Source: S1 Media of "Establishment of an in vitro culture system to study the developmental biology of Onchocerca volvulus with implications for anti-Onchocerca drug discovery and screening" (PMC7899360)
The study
The authors collect infective L3 larvae of the human filarial parasite Onchocerca volvulus from experimentally infected Simulium damnosum blackflies, culture them in different media and sera with or without mammalian feeder cells, and follow their motility, moulting, size and behaviour.

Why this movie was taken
It records the behaviour of worms, identified by the authors as adult male and female, at day 214 of culture. They are in a well of a 48-well plate in DMEM with 10% fetal bovine serum, on a layer of LLC-MK2 monkey kidney feeder cells. The parasites were viewed with an inverted light microscope; no fluorescent marker or stain is described, and the red colour is not a reporter. Single panel, no labels, clock or scale bar; frame interval and real duration are not stated. About two thirds of the frames are repeats. Whether the microscope field was moved during filming is not stated.

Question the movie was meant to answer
How do adult male and female worms kept together in this culture move and behave relative to each other?

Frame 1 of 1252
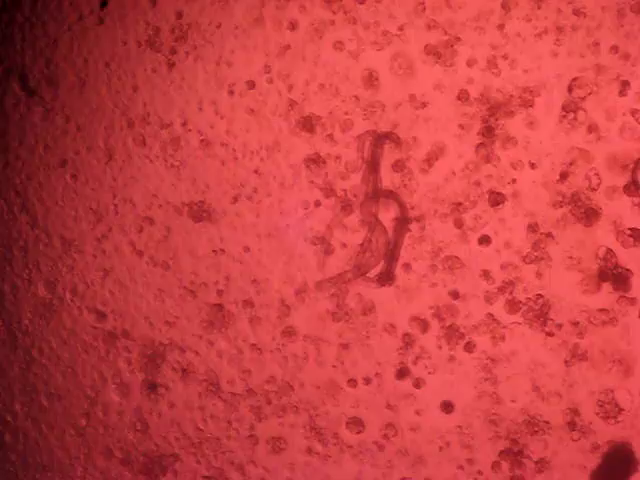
Filarial worms lie on a layer of LLC-MK2 monkey kidney cells, which stand in for host tissue by conditioning the medium and probably supplying factors the parasite cannot make. A nematode moves with longitudinal muscle only: contraction on one side bends the pressurised, cuticle-bound body while the other side relaxes, under cholinergic excitation and GABAergic inhibition. In people, mature *Onchocerca volvulus* females stay coiled in nodules, while the much smaller males migrate between them to mate. The movie asks whether worms the authors identify as male and female move independently, or approach and stay in contact.

At the start, slender bodies are already in close contact, crossing or entwined along part of their length, with one bent into a tight hook and another stretch arched into a loop. Such curvature fits muscle tone, but a still image cannot show movement, and the overlap hides where each body begins and ends, so neither sex nor mating can be read here. The worms are only about as wide as a rounded feeder cell, so they seem far smaller than mature adults from nodules. The feeder layer is uneven: a textured sheet persists on one side, while around and beyond the worms many cells are rounded, clumped or vacuolated, probably detached or dying.

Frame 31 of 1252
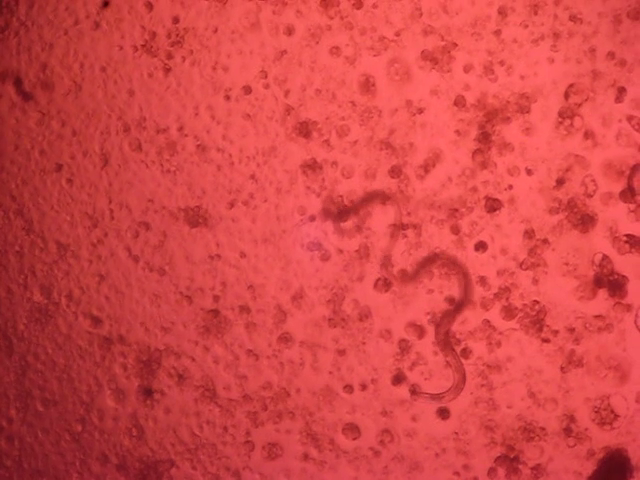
The worm body is actively undulating: the compact tangle opens into a long, sinuous shape, then its bends deepen again. Muscle on opposite sides of the body must be contracting at different points along its length, with the pressurised body cavity and elastic cuticle turning this into alternating curves. The feeder cells barely shift, so the movement is the parasite's own.

Once extended, most of the bends run through one stout body that narrows into a pale stretch. Beyond that stretch, however, the end beside the clumped cells does not unfold. It stays a short dark bundle of strands lying side by side, with a gap between them and small projections at its tip. The tangle has therefore opened only in part, and this bundle could be the same worm doubled back or a second worm entwined with it.

The bundled end stays near the same clumped cells while the free end reaches out, then sweeps back and curls. The defocused portions probably lift off the feeder layer. This is vigorous bending with little net travel, perhaps because the worm gains little traction here, and the number of animals cannot yet be read.

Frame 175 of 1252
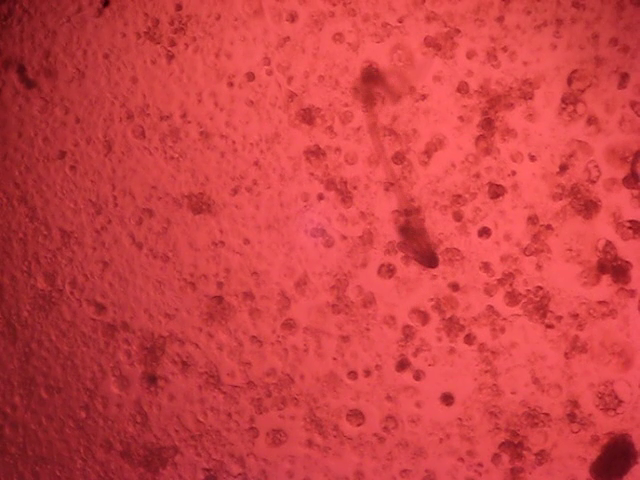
The parasite keeps a tangle at one end, from which a slender strand swings out, while the stout body at the other end closes into a loop; the assembly then shifts bodily across the feeder layer. As the tangle curls into a C, the strand bows away from it, crosses the pale link and extends with a free tip of its own, then is drawn back as the tangle winds into a tight coil. One-sided contraction would sweep and then gather it. Meanwhile the stout portion passes from S-bends to a loop with a hooked, blunt tip, joined to the coil by a slender, almost straight stretch. Finally the loop collapses into a dense bundle and everything is displaced in the direction of the coil, past feeder clumps that stay put. Its blur suggests it has lifted off the layer, probably lurching through the medium rather than crawling.

The strand moves while the stout body keeps its own rhythm, and its tip is separate from the blunt tip. Two ends could still belong to one worm, but a third, darker point at the end of the C suggests a slim second worm entwined near the narrow end of a stouter one. No mating contact is resolved.

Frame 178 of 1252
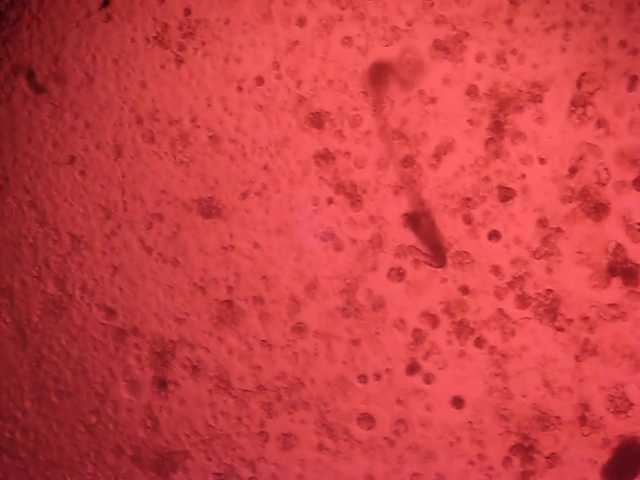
The worm is partly opening its fold at the end nearest the sharp hairpin, while its far end stays curled. In frame 175 a slender terminal stretch lay pressed against the dark, folded body. It has now swung away to leave a narrow V, still joined at the bend. Muscle on the inner side of this bend has probably eased while the opposite side shortened, with the stiff cuticle helping to spring the tip outward. Because this happens within a few frames, local neuromuscular control seems brisk.

The slender tip is sharply focused, near the level of the feeder cells, whereas the far curl is blurred and rounder, probably held higher in the medium. The worm makes almost no headway: feeder cells and worm shift together, so that drift belongs to the plate or the view.

The thin limb looks like the worm's own tapering end folded back, but a second, slimmer worm cannot be excluded, and neither sex nor mating is shown.

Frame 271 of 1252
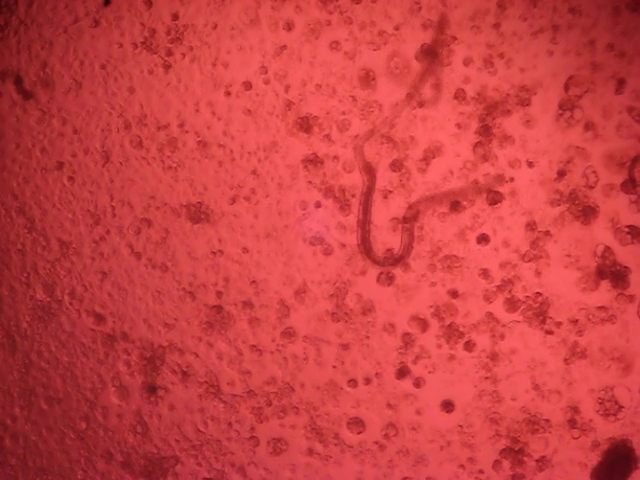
The stout worm unfolds and probes with its free end, while a slender strand swings out of the tangle at the opposite end. The hairpin opens first, and the released end forms a hook continuous with the body and of similar width, so the thin limb I noted earlier was probably this worm's own folded end. After a brief hold, the hook straightens and the end reaches out across the feeder cells as the bend behind it deepens into a U. Muscle on the inside of the hook probably relaxes while contraction shifts to the U, so neighbouring regions are controlled separately. Feeder landmarks show only a small shared drift, so this is reaching more than travel.

Beyond the narrow pale stretch, the tangle sharpens into a small loop, a short dark limb and the slender strand, a little over half as wide as the stout limb. The strand frees its tip and sweeps outward in a smooth curve, while the dark limb and the link hardly change, before the region blurs. Its active bending rules out loose cuticle. With the blunt tip at the far end and the dark limb's apparent tip, this makes three ends, so a slim worm is probably entwined around the narrow end of a stouter one. Copulation is not shown.

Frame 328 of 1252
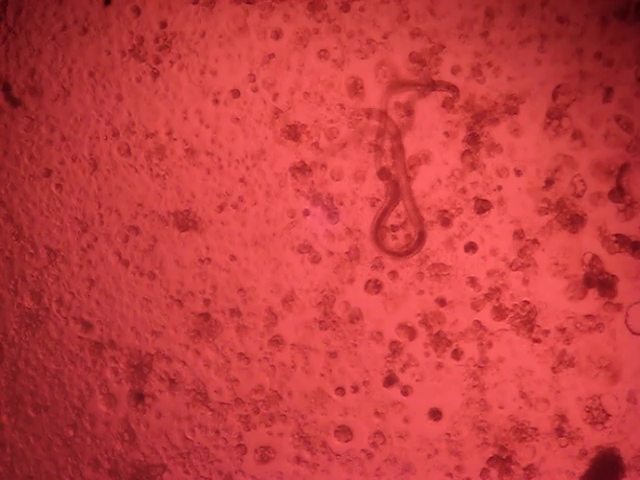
The stout worm closes its U-bend into a teardrop loop by sweeping its probing end across to the other limb, while the slender strand swings to the opposite side of the tangle. Stronger shortening along the inside of the bend, with the outer side yielding, would bring the limbs together; the bend itself barely travels past the feeder cells. Most of the sweep comes early. The reaching end then shows a blunt, rounded tip against the narrow link, just short of the tangle, before overlapping it, and the loop persists while the far portion flexes into a hook.

The slender strand first lies bowed beside the tangle, then hangs out into the medium beyond it, blurring toward its end, and later curves back. At the same moment the dark upper limb tapers to a clear tip. The blunt tip, the tapering tip and the far-reaching strand are visible together and move separately. One worm has only two ends, so at least two worms are very probably here: a stout one, and a slimmer one looped around the region where the stout one narrows. The blunt end thus reaches the place where its own other end meets the partner. This is contact in which the animals move independently, but no copulatory attachment is resolved.

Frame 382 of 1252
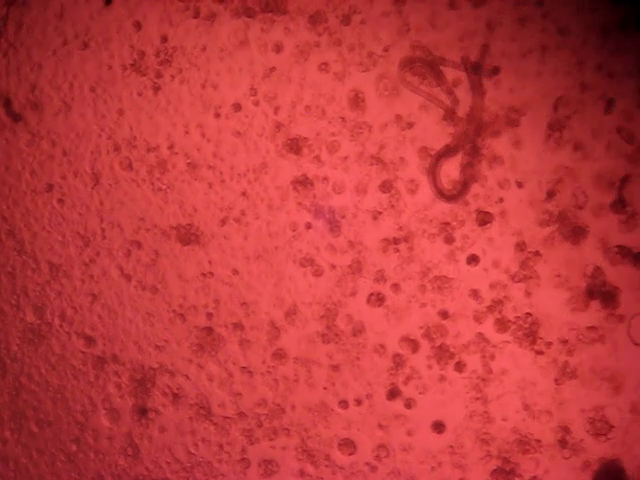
The stout worm pulls its loop toward the tangle, then opens the paired limbs and refolds them into a looser figure-of-eight. Most of the displacement comes early and exceeds the small shared drift of the feeder cells, so the worm is shifting itself. It may be shortening the bends around the tangle to draw the trailing loop forward, though a lift through the medium would look similar. During this pull, a pale, raised strand extends away on the far side of the link while the tangle's dark tip hooks the other way, so the entwined partner is carried along without being thrown off. The limbs next straighten and part, implying more balanced tone along them, while the lower bend stays tightly flexed. A separate dark end then extends from the tangle and briefly hooks. Finally, the limbs cross again, an upper loop closes, and the stout worm's blunt end emerges beside that crossing.

With the limbs apart, the slim, pale link is continuous with the thicker loop, narrowing at a slight shoulder. It therefore seems to be the stout worm's own thin region rather than the partner. The darker, textured strand inside the upper loop is the wound part of the tangle and ends in its own tip, so it probably includes the second worm. Contact persists, but no copulatory attachment is visible.

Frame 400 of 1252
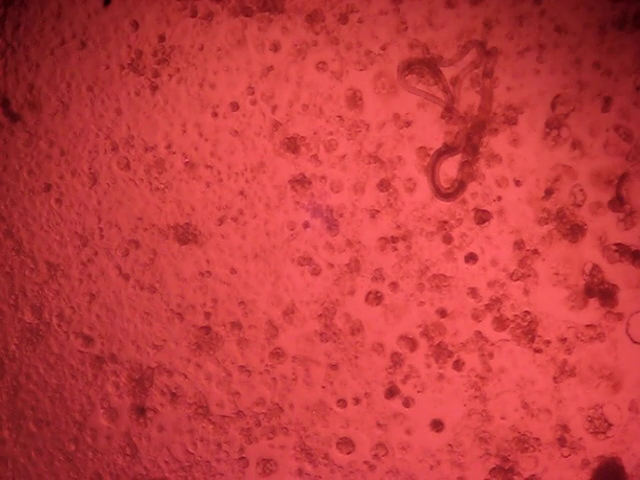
The slender strand refolds near the upper crossing while the two larger loops hold almost unchanged. At first it runs pale from the upper loop across the stout worm's upright limb and ends just beyond it in a dark, blunt knob, probably its tip or a tight bend turned toward the viewer. The knob then disappears quickly, and a slender length lies beside the upright limb. This length swings inward toward the upper loop, opening a narrow gap, while the connecting stretch rises into an arch. One-sided shortening would fold the strand back on itself, followed by renewed bending to separate its arms; the steady loops suggest sustained muscle tone elsewhere.

The feeder cells show only slight shared drift, so this is local flexing without travel. The strand folds while the stout limb beside it stays still, as expected of a second worm with its own muscle, though its connections within the tangle remain blurred. The upper crossing opens, which argues against a fixed attachment there. Whatever holds the two animals together must lie deeper in the tangle, and no mating is shown.

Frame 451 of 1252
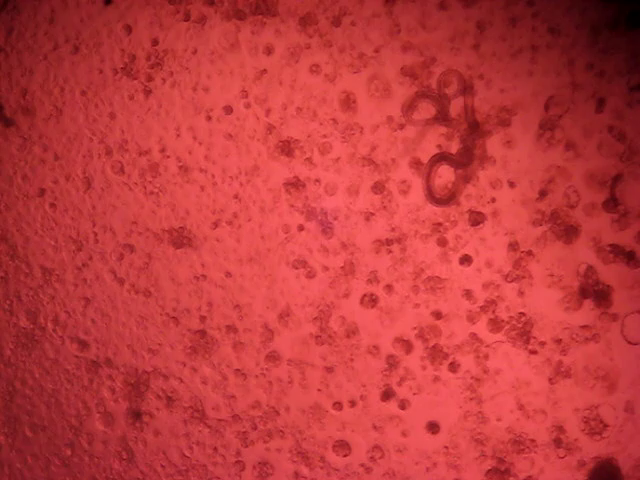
A slender end reaches out of the upper tangle and withdraws, and the upper coils then gather toward the lower loop. As the end reaches out, nearly straight, past the upper loop, a small second loop opens at the other side of the tangle. The end then fades and disappears, while the small loop stays and rounds up. Balanced tone would hold the end straight, and one-sided shortening elsewhere in the same strand probably forms the loop; the end may have been drawn back or lifted out of focus. The upper coils finish closer to the lower loop, which hardly moves past the feeder cells, so this is compaction rather than crawling.

Meanwhile, a rounded, blunt structure curls inside the lower loop, stays there, and is gone once that loop widens late on. It is probably a free end, though a tight fold would look similar. The outgoing end is too slender to be the stout worm's blunt tip and is probably the slim partner probing while its middle stays wound in the tangle. The changing crossings look like loose entanglement that neither animal breaks, with no mating attachment visible.

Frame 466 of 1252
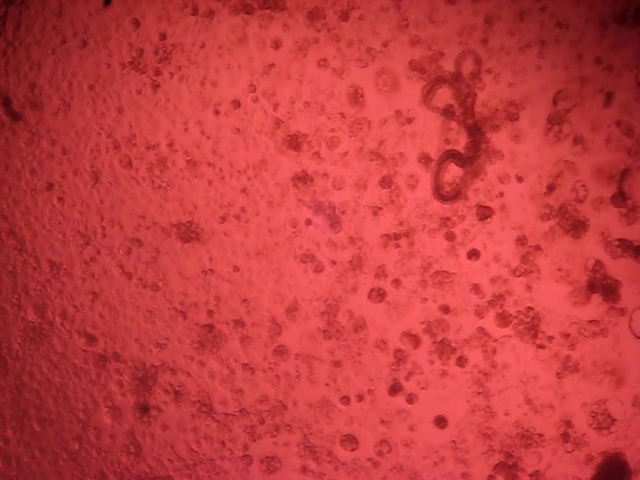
The worm swings a slender, defocused stretch in toward its upright body while it loosens the compaction I described last time. This stretch emerges below the side loop, first slanting well away from the body. It then steepens steadily and ends almost alongside the upright limb. One-sided shortening near its base could swing it like a hinge, and its blur suggests that it lies at a different height from the feeder cells.

Late on, the small top loop extends away from the lower loop and the side loop draws in toward the upright limb, beyond the small drift shared with the feeder cells. The lower loop narrows but stays anchored, so the worm again reshapes locally rather than travelling.

A dark knob appears at the base of the side loop, perhaps a tip or a steep fold. The moving stretch could be the worm's own free end or a slim partner; its attachment is hidden, and the loops loosen without any visible mating contact.

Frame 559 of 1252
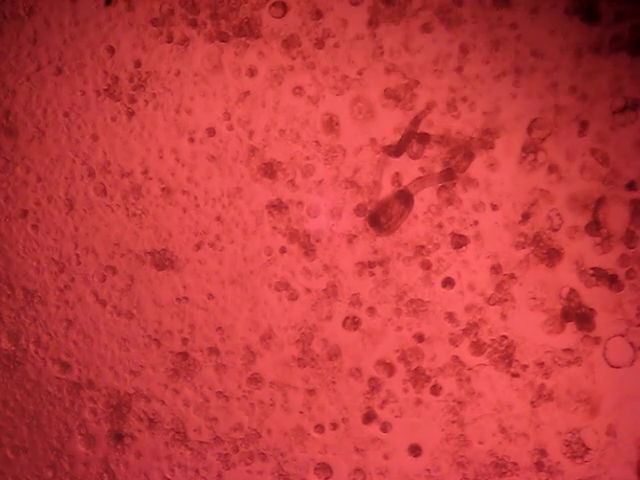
The pair unravels into two curled regions joined by a slender stretch, then folds together again. The stout worm's lower loop first tightens into a coil, while its adjoining limb swings free, first short and bent, later nearly straight, with a blunt tip. That end then hooks and sweeps back, while the coil persists. Sustained one-sided muscle tone probably holds the coil, with changing tone beyond it driving the sweep. The coil appears alternately edge-on and as an open ring, so it is probably tilting or twisting in the medium. Relative to the feeder cells it shifts modestly; the larger late shift is shared with the plate or view.

When the ring opens, the slender stretch meets one side and the blunt limb leaves another, so the ring is a loop of the stout worm. At the other end, the stretch runs almost straight into a thickened dark part ending in a slim tip, and a slender strand leaves this part sideways, with a small loop at its base and a long free arm. The blunt tip, the slim tip and the side strand are three ends seen at once. The simplest reading is that the stout worm tapers to the slim tip and a second worm is wound around that tapered part. The join is hidden, and no spicules or vulva can be seen, so this is attachment without proof of mating.

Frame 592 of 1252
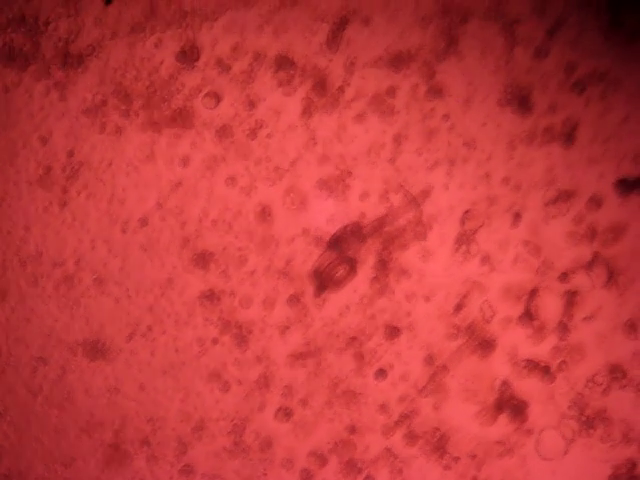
The pair draws together: the coil and the upper bundle, which had been apart, now lie nearly end to end. Measured against the feeder cells, the approach continues through the interval, with the stout worm's coil moving about twice as far as the bundle. Sustained one-sided contraction probably keeps the coil wound, and added bending in the connecting stretch would pull the two together. The much larger drift is shared with the feeder cells.

As the coil turns, it shows nested curves and gains a small knob at its outer edge, perhaps a tip. The body therefore seems to make more than one turn, or carries a second strand along it.

At the far bend, a pale, slender strand rises beyond the stout worm's blunt end, lengthens to a tapering free tip, and bends over. It is narrower than the limb beside it and changes shape on its own, so it is probably the slim partner's free end. Late on, the feeder cells blur while the coil stays better resolved, which suggests it lies at another height. Contact tightens as the partner's end comes alongside the stout limb, but mating is not shown.

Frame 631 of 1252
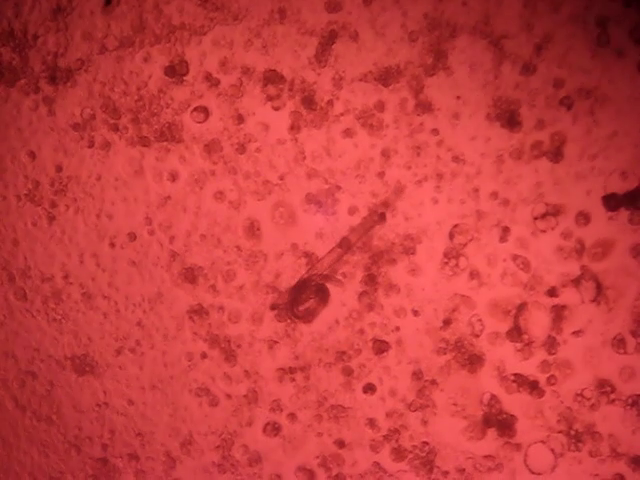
The stout worm straightens the limb leading away from its coil, and the slender strand hooks across it and draws in. The strand, whose free end I described last time, crosses the straight limb just short of its blunt tip. Most of the change follows: the hook shortens to a narrow band across the limb, leaving two nearly parallel strands joined by dark spots where they seem to cross, as if loosely twined. Balanced muscle tone would hold the limb straight, while the slim worm probably bends around it or is pulled back along it.

The coil's opening narrows to a slit, by tightening or tilting, and the coil shifts modestly away from the blunt tip, beyond the drift shared with the feeder cells. The limb therefore seems to extend by moving the coil rather than advancing its tip.

The blunt tip and the hook's free end are clearly separate, and the knob on the coil's edge is probably a third end, as two worms require. The slim worm now touches the stout one near the blunt end as well as in the tangle, so its contact is not confined to one site. Twining is shown; copulation is not.

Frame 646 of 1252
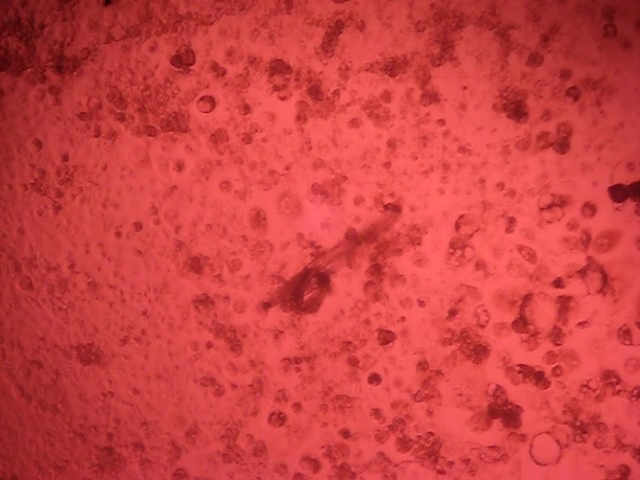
The pair holds the coil in place while both ends of the assembly change. On the far side, the pale tip that reached past the last crossing fades early, so the limb now ends in a dark, rounded knob. Local shortening may have drawn this tip back or folded it over, although a lift out of focus would look similar. Later, the small knob at the coil's edge slides outward as a short, tapering projection, well beyond the drift shared with the feeder cells. Easing of one-sided contraction there would let that stretch slip out of the coil, while sustained tone keeps the rest wound.

This outward movement makes the coil-edge knob more likely to be a true free end than a fold. The paired strands between the two ends have blurred into a thicker bundle, pressed together or lifted off the feeder layer. The slim worm's hooked end is no longer distinct, most simply because it lies within this bundle, so the two animals remain twined even though only two ends show now.

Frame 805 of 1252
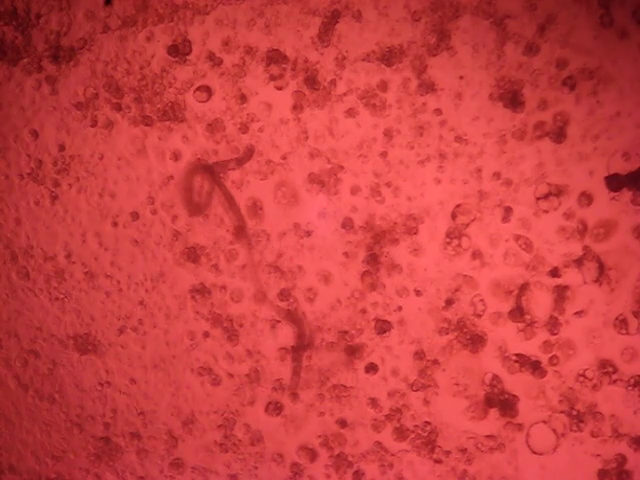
The pair balls up and then springs open into a long chain. First a slender, tapering tip reappears beyond the dark knob and parts from the stout worm's blunt limb, which ends beside it; the projection at the coil's edge lengthens at the same time, so three ends show together. The whole assembly then collapses quickly into a compact knot of nested rings, which it holds with little change, presumably by sustained one-sided contraction. Release is fast: a wide, pale loop swells from one side as a limb pushes out the other, and the stout worm ends as a looped, hook-tipped end joined by a slender link to the tangle. Both ends of the chain move far past feeder cells that barely shift, probably driven by easing tone and elastic recoil of the cuticle.

With the knot undone, the far end of the link splits at a dark crossing into two diverging tips. One blunt end and two fork tips again make three ends, so the chain is a stout worm with a slimmer one still wound about its narrow end. Even this violent balling and release does not part them, which suggests coiling grip or attachment rather than chance contact. No copulatory structure is resolved.

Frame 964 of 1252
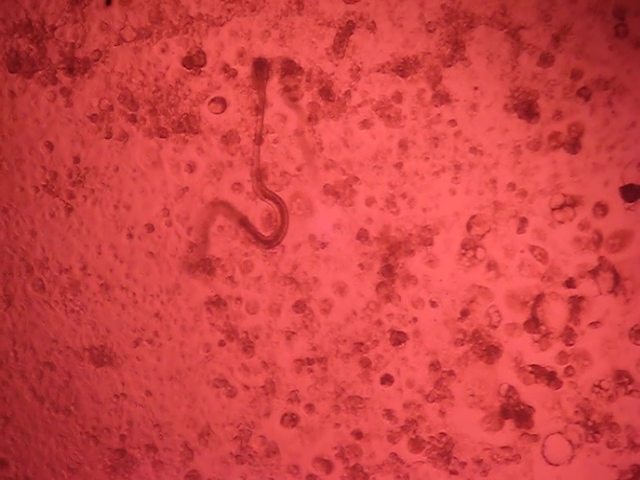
The linked pair turns itself end for end, then draws out into travelling-looking bends. First the coiled end of the stout worm opens into a broad loop and pushes out a blunt tip, while the fork at the tangle changes angle, one arm lifting out of focus. The thicker body then swings to the opposite side, becoming a long sinuous limb, while the tangle moves up beside a feeder-cell clump. The feeder cells barely shift during this turn, so alternating muscle contraction and release probably drives it. Later the waves shorten into a tight U-bend and the motion slows; the last drift is largely shared with the feeder cells.

The link now lies straight and sharply focused, yet stays much narrower than the thick body, with an abrupt step where they meet. Defocus therefore cannot explain its thinness. It may be a constricted or twisted part of the stout worm, or the partner lying in line with it. Beyond the tangle, a faint slender strand hangs into the medium and slowly changes its curve, so the slim worm is still present at the far end. The stout worm does most of the moving and the tangle is carried with it. The connection persists throughout the turn, but nothing identifies it as mating.

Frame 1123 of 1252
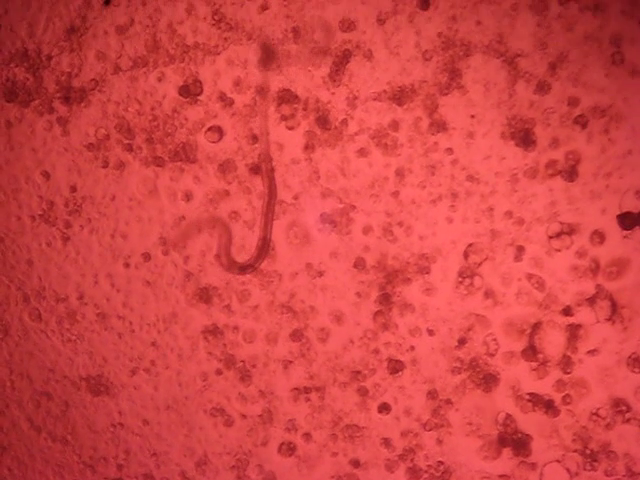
The stout worm swings its thick free limb around, folds up and then reopens, with its U-bend acting as a pivot. The limb first reaches out beyond the bend, then sweeps quickly to the other side and lies alongside the slender link. The assembly next collapses into a dark, narrow V, one arm ending in a clear, blunt tip, and holds this shape before spreading again. Strong shortening inside the bend would close the limbs together, and its release plus cuticle recoil would reopen them. Measured against the feeder cells, the bend finishes near its starting place while the opposite end lies farther away, so this is mainly local reshaping; the large late drift is shared.

Midway, the link leads into a narrow loop within the tangle and still meets the thick body at an abrupt step. By the end the stout body seems to narrow into the link more gradually, though that stretch is defocused. The tangle follows every swing of the link but rarely comes into focus, so what the slim partner does here cannot be followed. The connection persists, and no mating attachment is resolved.

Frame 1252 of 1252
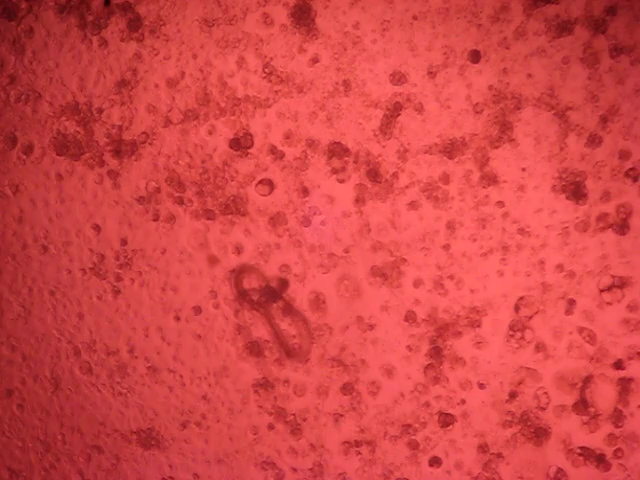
The linked pair stretches out, then the stout worm folds its blunt end back onto the tangle and both gather into a compact twisted bundle. The U-bend first opens into shallow waves as the free limb reaches away; alternating contraction along opposite sides would produce this shape. A brief blur that also affects the feeder cells hides part of the next turn. The free limb then hooks, swings up and lays its blunt end across the narrow link beside the tangle, and the body closes into two loops, probably by strong one-sided shortening. The feeder cells share only the early drift, so the later gathering is the parasite's own.

As this happens, the thick body narrows rather smoothly into the fine link, which makes the link more likely to be the stout worm's own tapered part than a join. The link runs into the tangle, from which one slim tip points onward and a short side branch swings from one side to the other. With the blunt end beside them, three ends are again visible, and the branch moves independently of the tip. The movie ends with a stout worm and a slimmer one still entwined near the stout worm's narrow end; sex and copulation remain unresolved.

